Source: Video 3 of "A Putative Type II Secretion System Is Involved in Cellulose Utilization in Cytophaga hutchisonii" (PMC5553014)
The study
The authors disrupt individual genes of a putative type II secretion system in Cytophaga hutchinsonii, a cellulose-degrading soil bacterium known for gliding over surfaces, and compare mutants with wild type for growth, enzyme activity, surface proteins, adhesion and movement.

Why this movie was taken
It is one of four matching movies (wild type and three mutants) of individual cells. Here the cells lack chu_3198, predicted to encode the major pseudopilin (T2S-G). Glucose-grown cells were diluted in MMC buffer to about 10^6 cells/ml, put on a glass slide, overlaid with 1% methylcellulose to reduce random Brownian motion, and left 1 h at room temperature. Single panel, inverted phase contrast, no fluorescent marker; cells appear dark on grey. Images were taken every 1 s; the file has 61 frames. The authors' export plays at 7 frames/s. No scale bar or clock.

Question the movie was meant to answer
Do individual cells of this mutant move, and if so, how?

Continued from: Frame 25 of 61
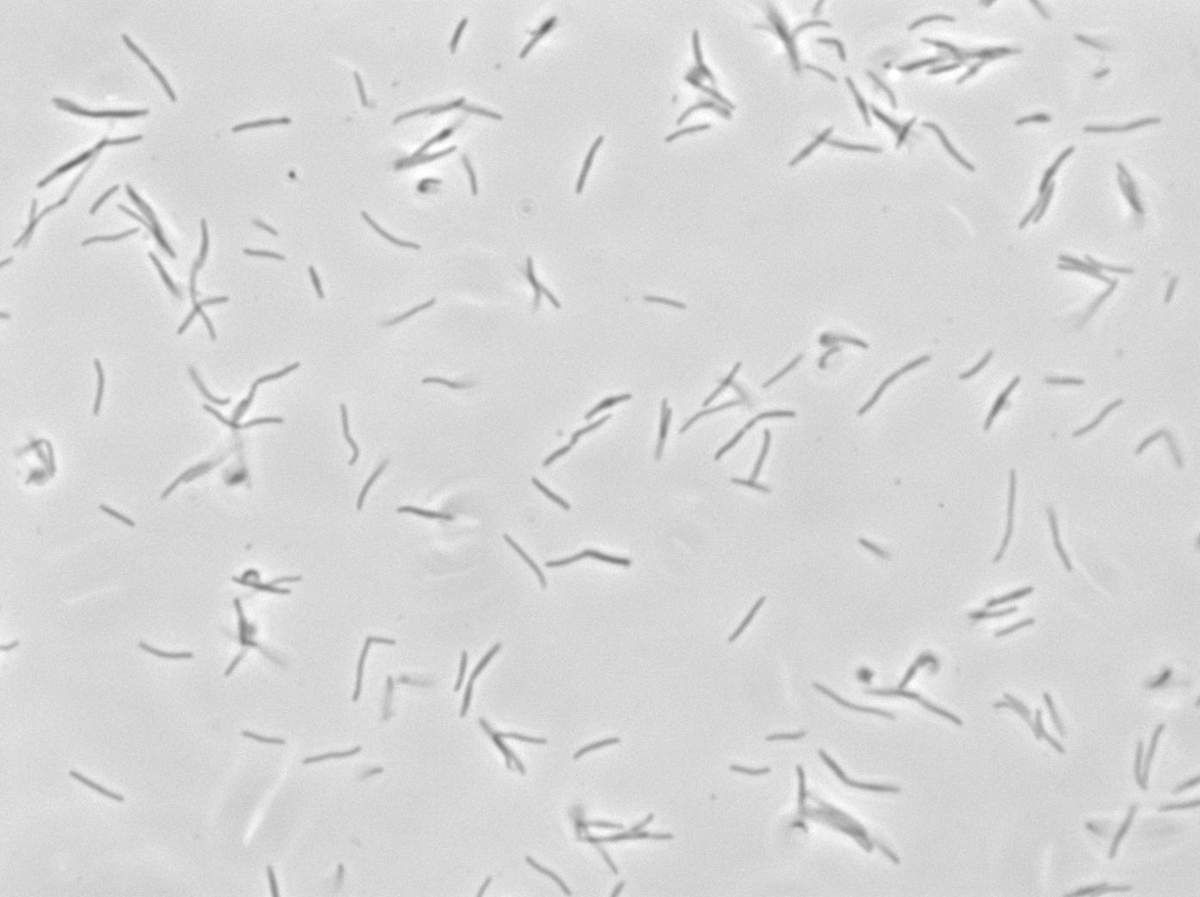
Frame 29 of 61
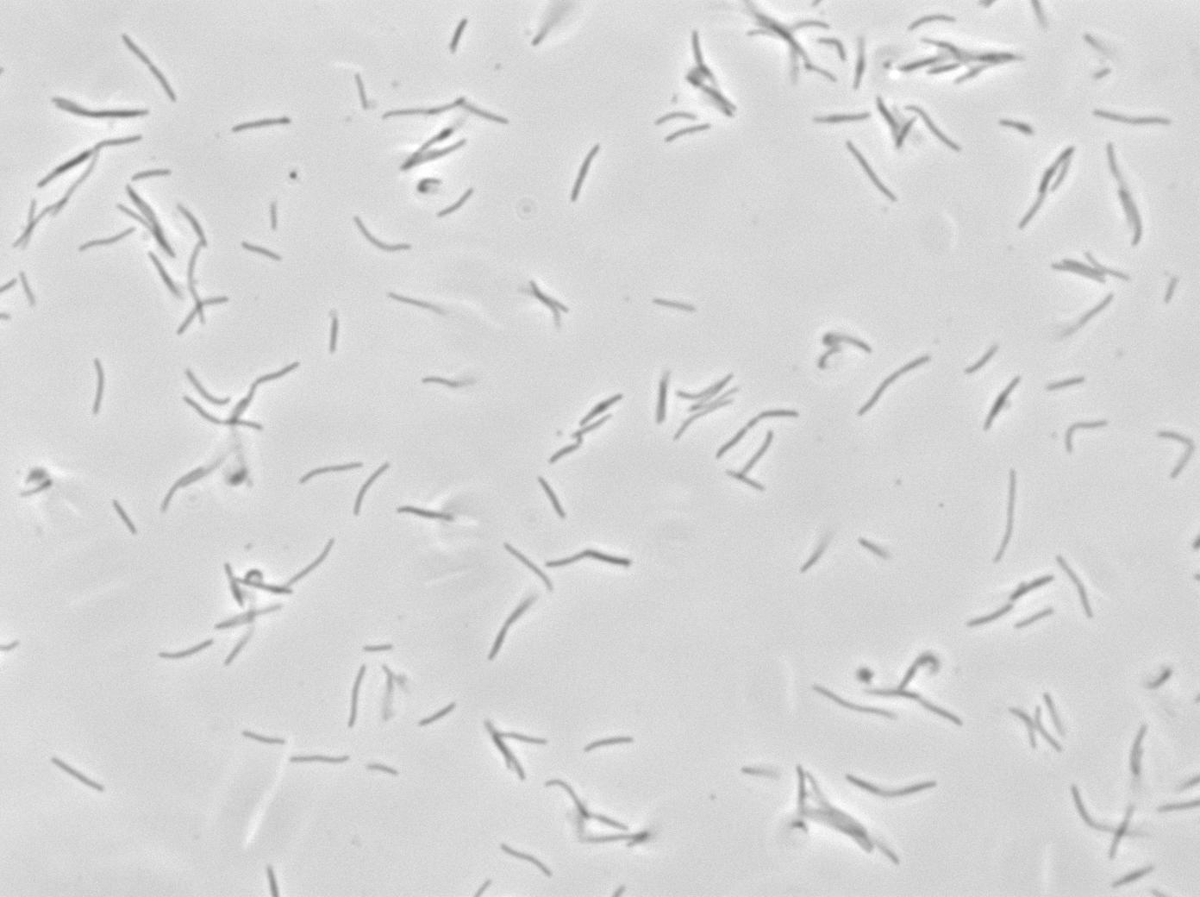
Gliding cells steer by bending the front and drawing the rest of the body round behind it. One isolated rod hooks its lower end to the side, folds into a hairpin, then feeds through the bend and straightens on a course roughly perpendicular to its original axis. The curved neighbour beside it stays put. This second turn of the kind supports a gripping front with drive spread along a flexible body, although uneven adhesion remains possible.

Contacts still yield to motion. Two side-by-side rods separate in opposite directions, and the longer one nearly halts after its first rapid advance. In the coiled cell's cluster, a member slides outward until little more than its rear touches.

Attachment can also loosen: a rod that glided about two body lengths ends with one end blurred, probably lifted from the glass while the rest stays near it. Tilting therefore occurs in both directions, while several flat rods remain fixed.

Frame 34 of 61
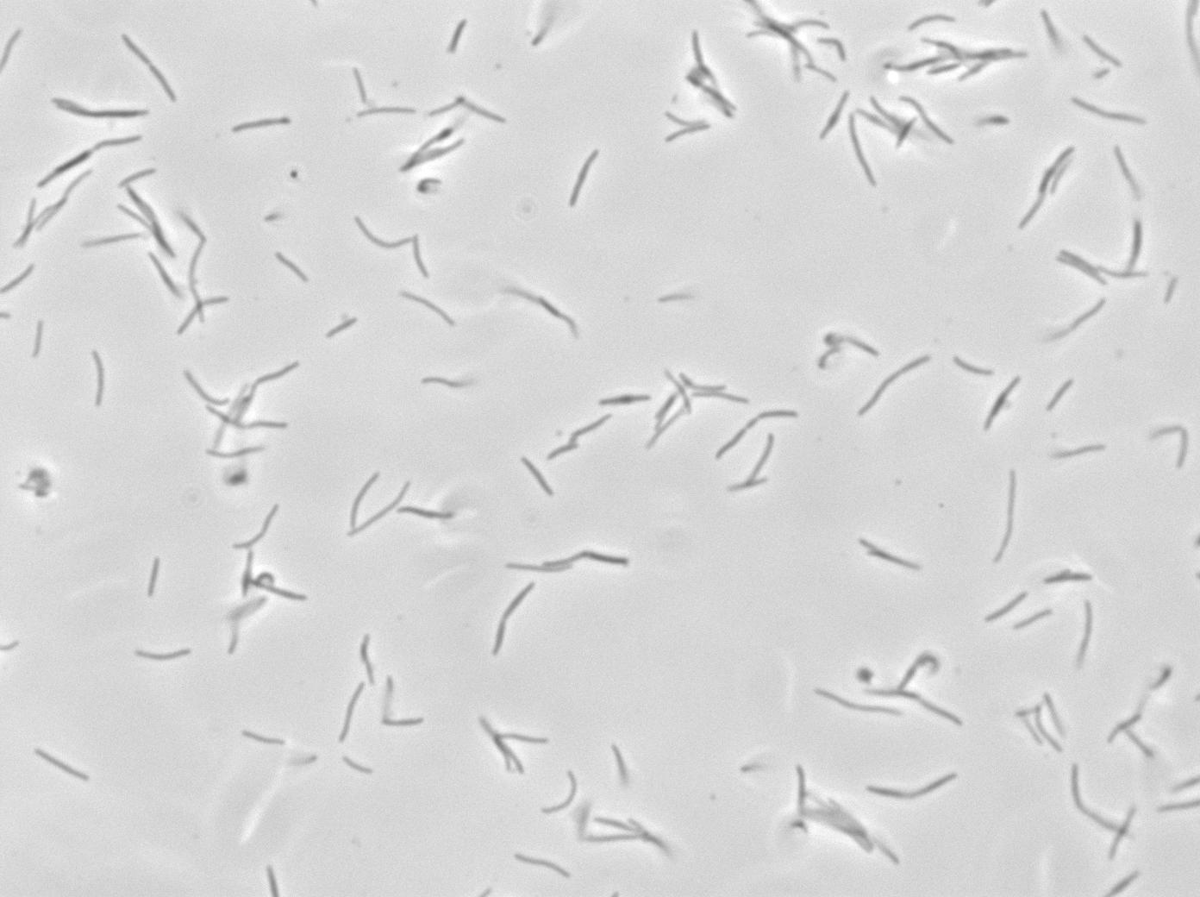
Gliding can carry a cell round in a tight circle. A rod leaving the knotted group near the bottom bends into an arc, and over four seconds the arc turns through roughly three quarters of a circle about an almost fixed centre. The cell probably runs along its own curve, driven along its length with its bend maintained, although rotation of the whole arc about an adhesion would look similar. The straighter rod nearby instead swings one way, then back through a wide angle with little net travel, as if pivoting on a local attachment.

Clusters still trade members. The rod that had slid outward from the coiled cell's cluster breaks free, glides about a body length and slows against a curved neighbour, while another rod turns and glides in toward that cluster. In the centre, a rod swings off one partner's tip and lines up along a two-cell chain, which barely moves. Separately, an isolated rod's tip blurs and it nearly stops, consistent with partial detachment costing it traction.

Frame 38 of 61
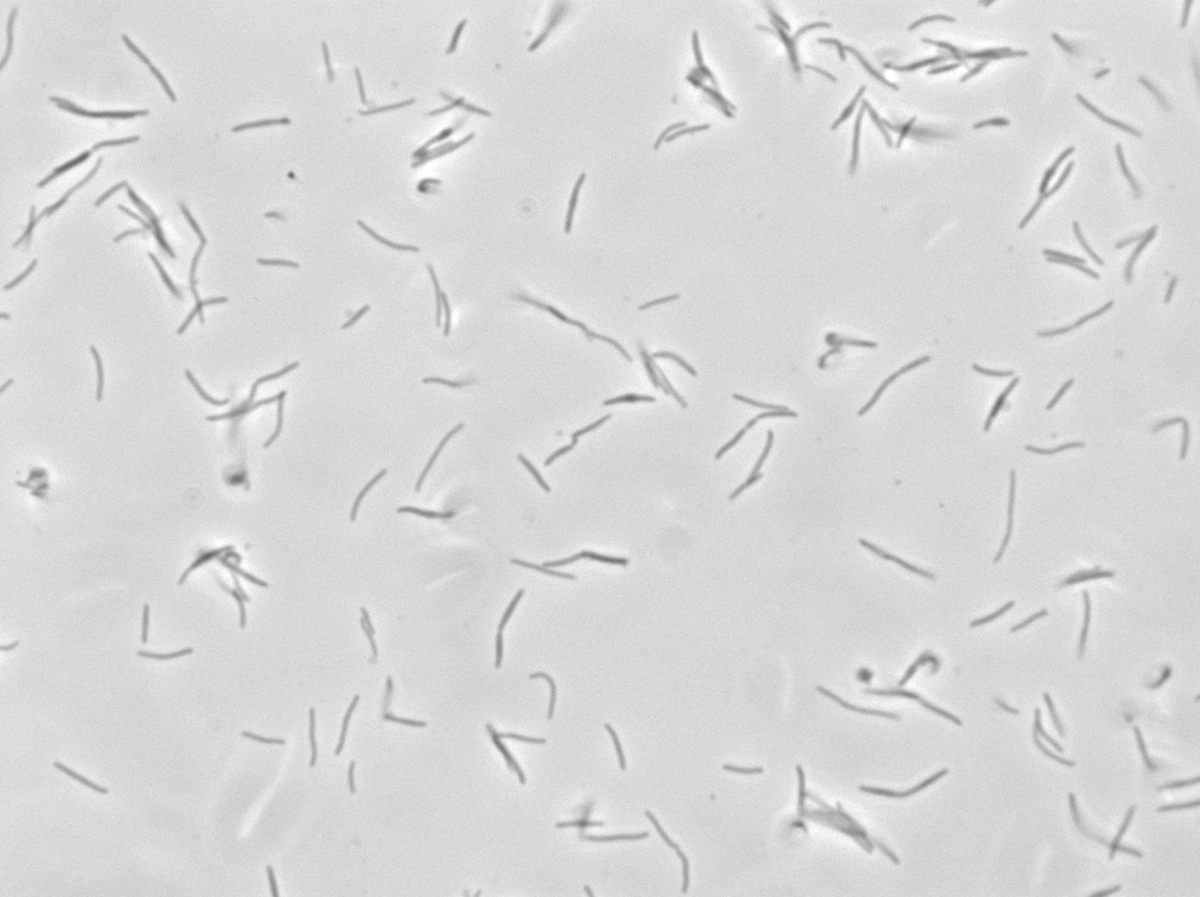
Curvature in a gliding cell is not locked in. The rod that was circling near the knotted group opens into a loose S, glides out past a neighbouring V-shaped pair, then hooks its leading end again. Leaving its turning centre this way favours self-propulsion along the body over passive rotation about one adhesion, although it could have been tethered earlier and released.

The coiled cell now moves with its coil in front, sliding along its straight axis during the last two seconds, so the deformed end does not abolish motility.

Partner exchange continues. In the centre, a rod backs out of a V, lingers about a second against the tip of a half-tilted cell, then glides clear. Another leaves its curved partner and slides alongside an isolated rod. A third leaves the central cluster and joins the end of a two-cell chain. The brief stop suggests that adhesion slows a cell without holding it. Several flat rods remain stationary.

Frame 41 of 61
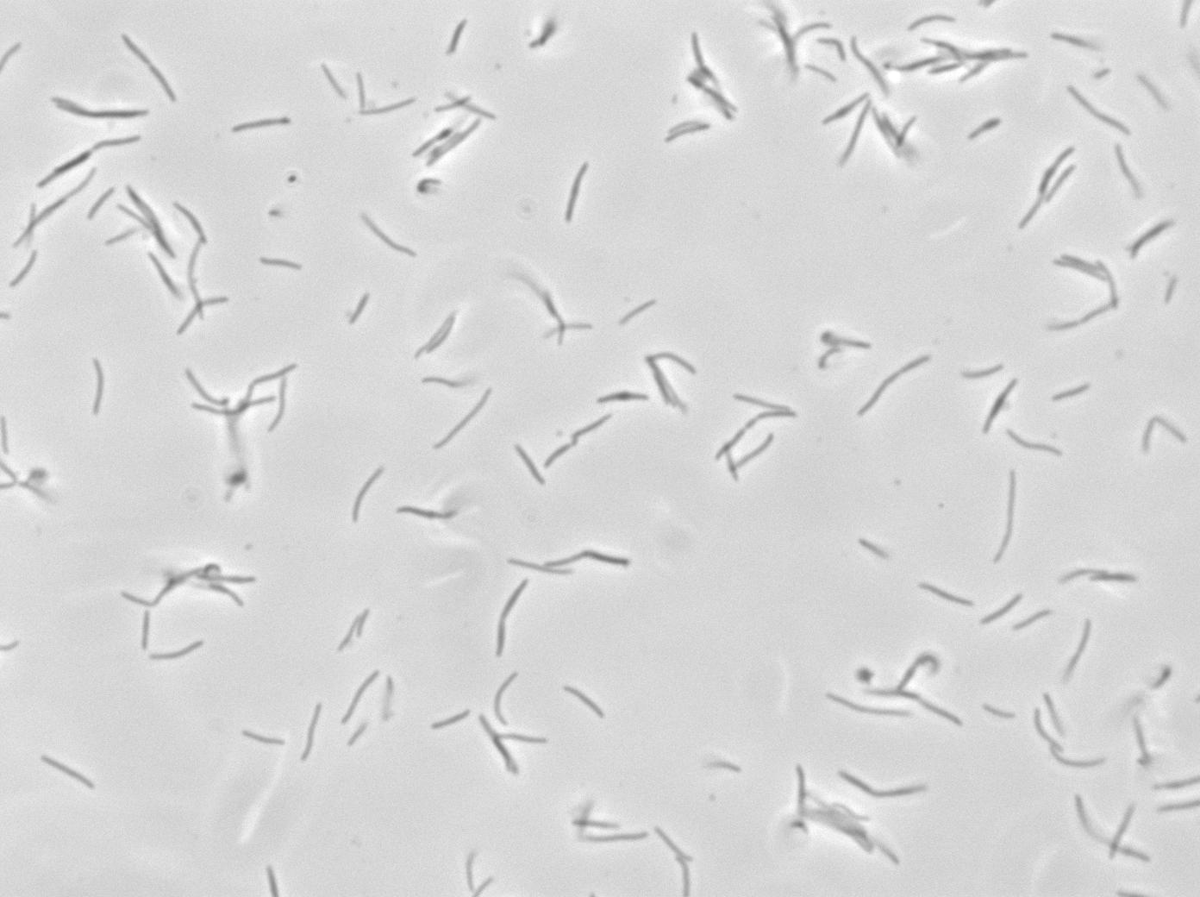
Gliding cells keep drawing their bodies round their own bends. The rod that had just hooked its leading end sweeps that end over and round in three seconds, while the tail climbs and follows, leaving an arc that opens the opposite way. A fixed pivot would not feed the tail through the curve like this, so drive along the flexible body remains the best explanation.

Cells also pull out of end-to-end contacts. In one straight pair, the longer cell holds for a second, then glides off about a body length while its short partner stays. They may be sisters, though no division was seen. A rod likewise abandons its partner in an L and travels about a body length.

New links form as others break: toward the right, a rod swings to bridge a side-by-side pair and a curved neighbour. Two small pairs pivot as units, probably about shared adhesions. A gliding rod ends with a blurred tip, consistent with partial detachment.

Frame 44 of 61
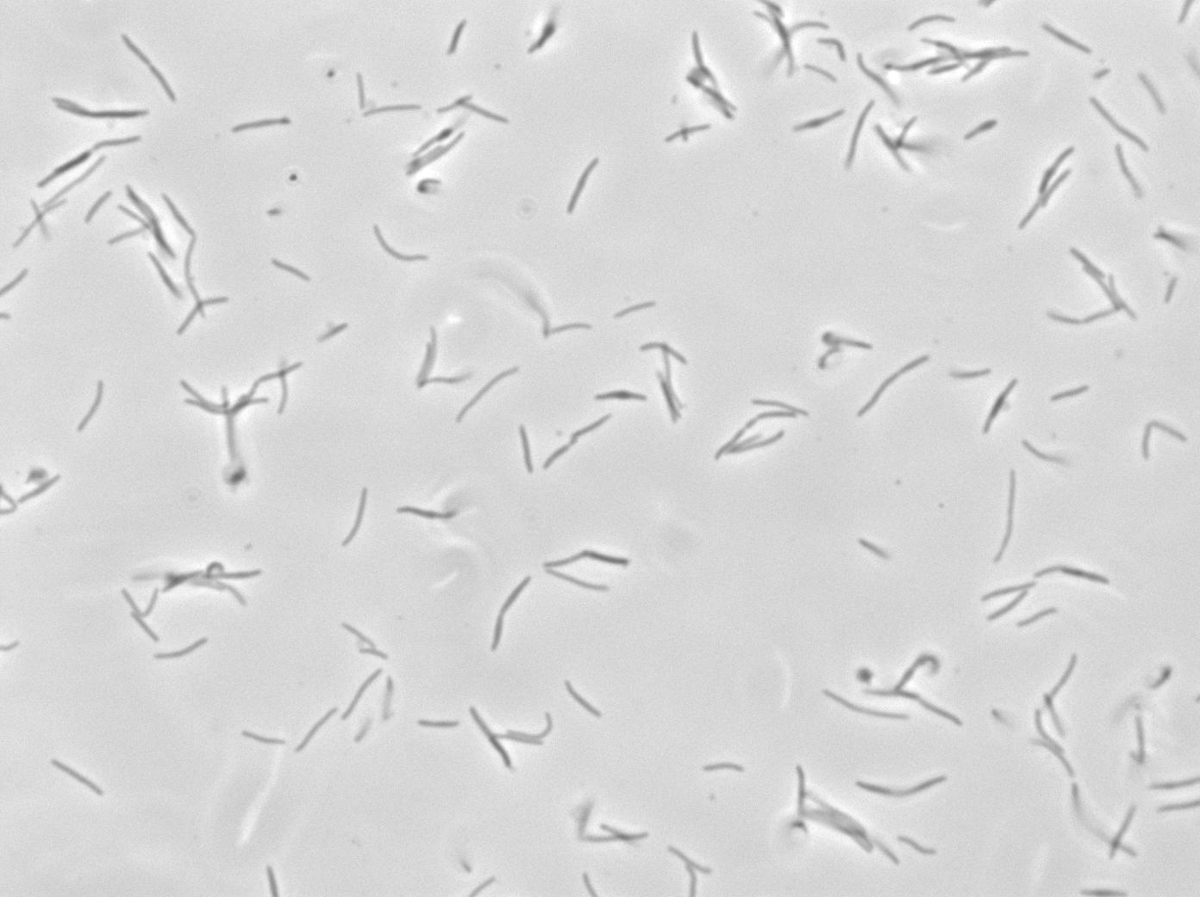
Some cells now rear up onto one end. A rod beside an L-shaped pair near the upper left swings, then within the next second shortens to about a third of its length, and a second later is a compact dark spot, as expected for a cell held at one pole and seen nearly end-on; tight coiling could look similar. It is a different object from the small dark dot a short way below it, which has sat unchanged since the first frame. A second rod, at the bottom, also shortens, to a short wedge sharp at one end and blurred at the other. Adhesion here is therefore probably local, and losing grip along the rest of the body would leave little of it able to pull. A faint rod elsewhere instead settles into focus.

Sliding contacts can run both ways. Near the centre, a side-by-side pair slides out end to end within two seconds, then folds back together as it meets a third cell. Another rod glides about half a body length into a neighbouring pair and stacks alongside it, while a V-shaped pair separates. The weak, movable contacts inferred earlier still fit, and several flat rods have not moved.

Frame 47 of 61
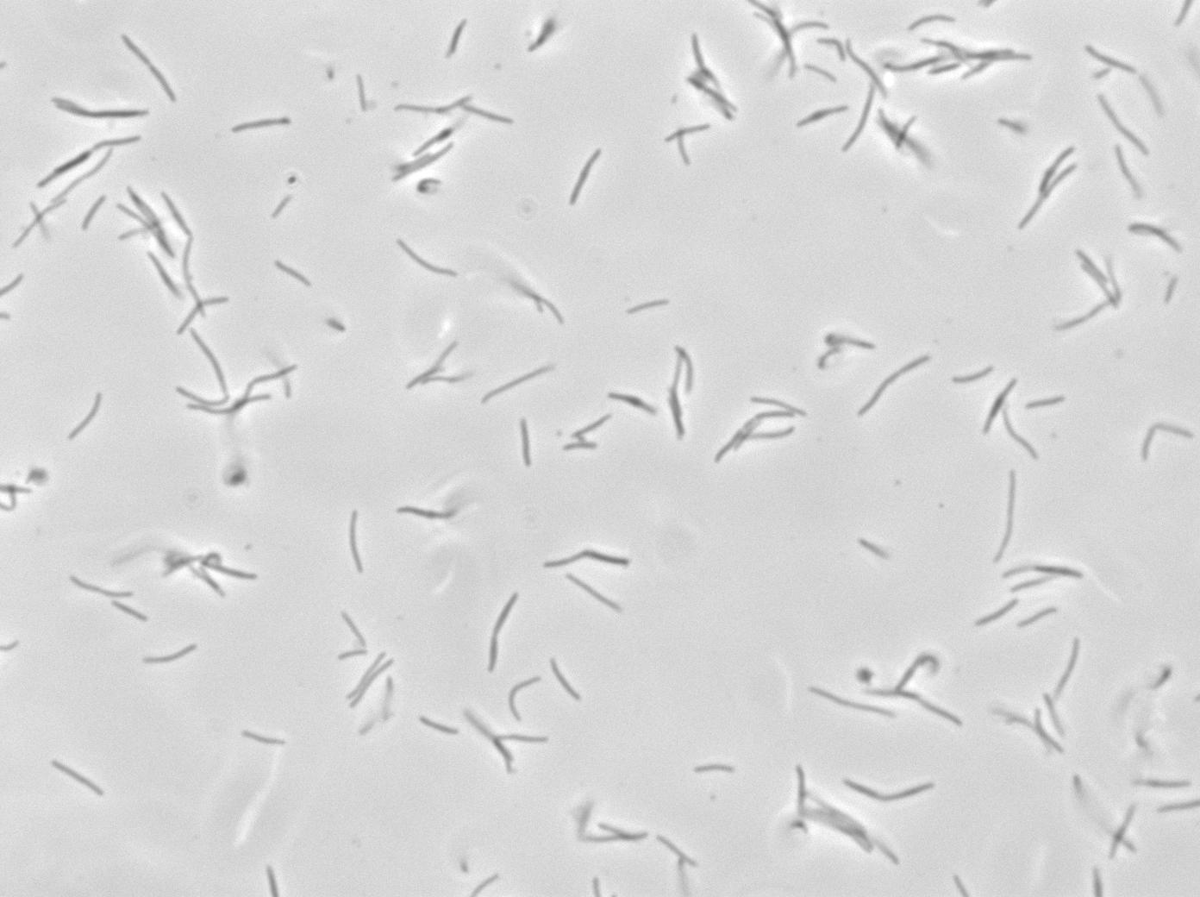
Crossing cells do not lock each other in place. In the Y-shaped group with a blurred knob at its base, the rod forming the stem slides lengthwise through the junction over three seconds and emerges on the far side, almost reaching the next cluster, while the other arms barely move. The knob and a faint shaft stay behind, probably a separate, raised cell. Over the preceding ten seconds or so a rod, probably this one, had already slid up through the junction and backed down behind it, blurring as if tilted. The passage is therefore more likely one run of a cell that moves back and forth than the restart of an idle motor.

The hooked rod below the centre leaves its cluster by following its own bend: it runs out, arches over and curls back the other way within three seconds, another turn that fits drive along a flexible body.

The cell that stood up beside the L-shaped pair stays a compact spot for about three seconds, until one end starts to blur outward, so a hold at one pole can outlast a brief tilt. Elsewhere rearing reverses: below it, beside the unchanging dark dot, a foreshortened rod lengthens into a flat one, while another short rod shrinks and blurs. Pairing continues too, as one rod glides up alongside another and stays beside it.

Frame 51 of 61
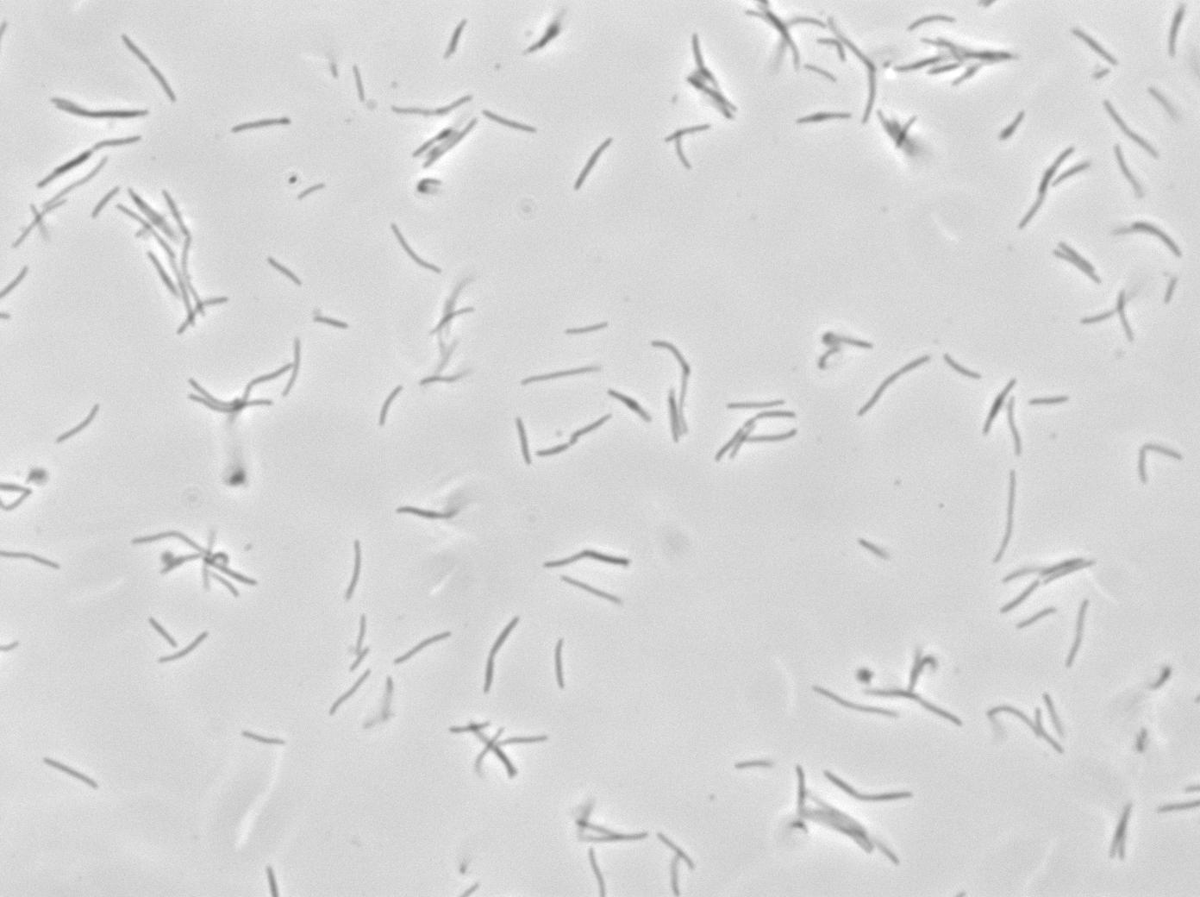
Gliding cells join and leave groups mainly by sliding along them. The rod that crossed the Y-shaped junction keeps its heading for another three seconds and slots into the next cluster, so contact at the crossing did not redirect it. A faint shaft still links the junction to the blurred knob, supporting a separate cell tilted off the glass.

A side-by-side pair slides apart in opposite directions over about three seconds, passing through an end-to-end stage before a gap opens. Adhesins pulling on the neighbour could start this, but the rods go on separating after losing contact, so each probably has its own grip on the glass.

The hooked rod below the centre unbends and glides back into the cluster it had left, showing again that bending is temporary. A short, blurred rod right of the Y-shaped group lengthens into a flat, focused one, supporting reversible tilting. The cell that reared up near the L-shaped pair instead stays foreshortened, sharp at one end and blurred at the other, as expected for a cell held by one pole. Several flat rods still hold position.

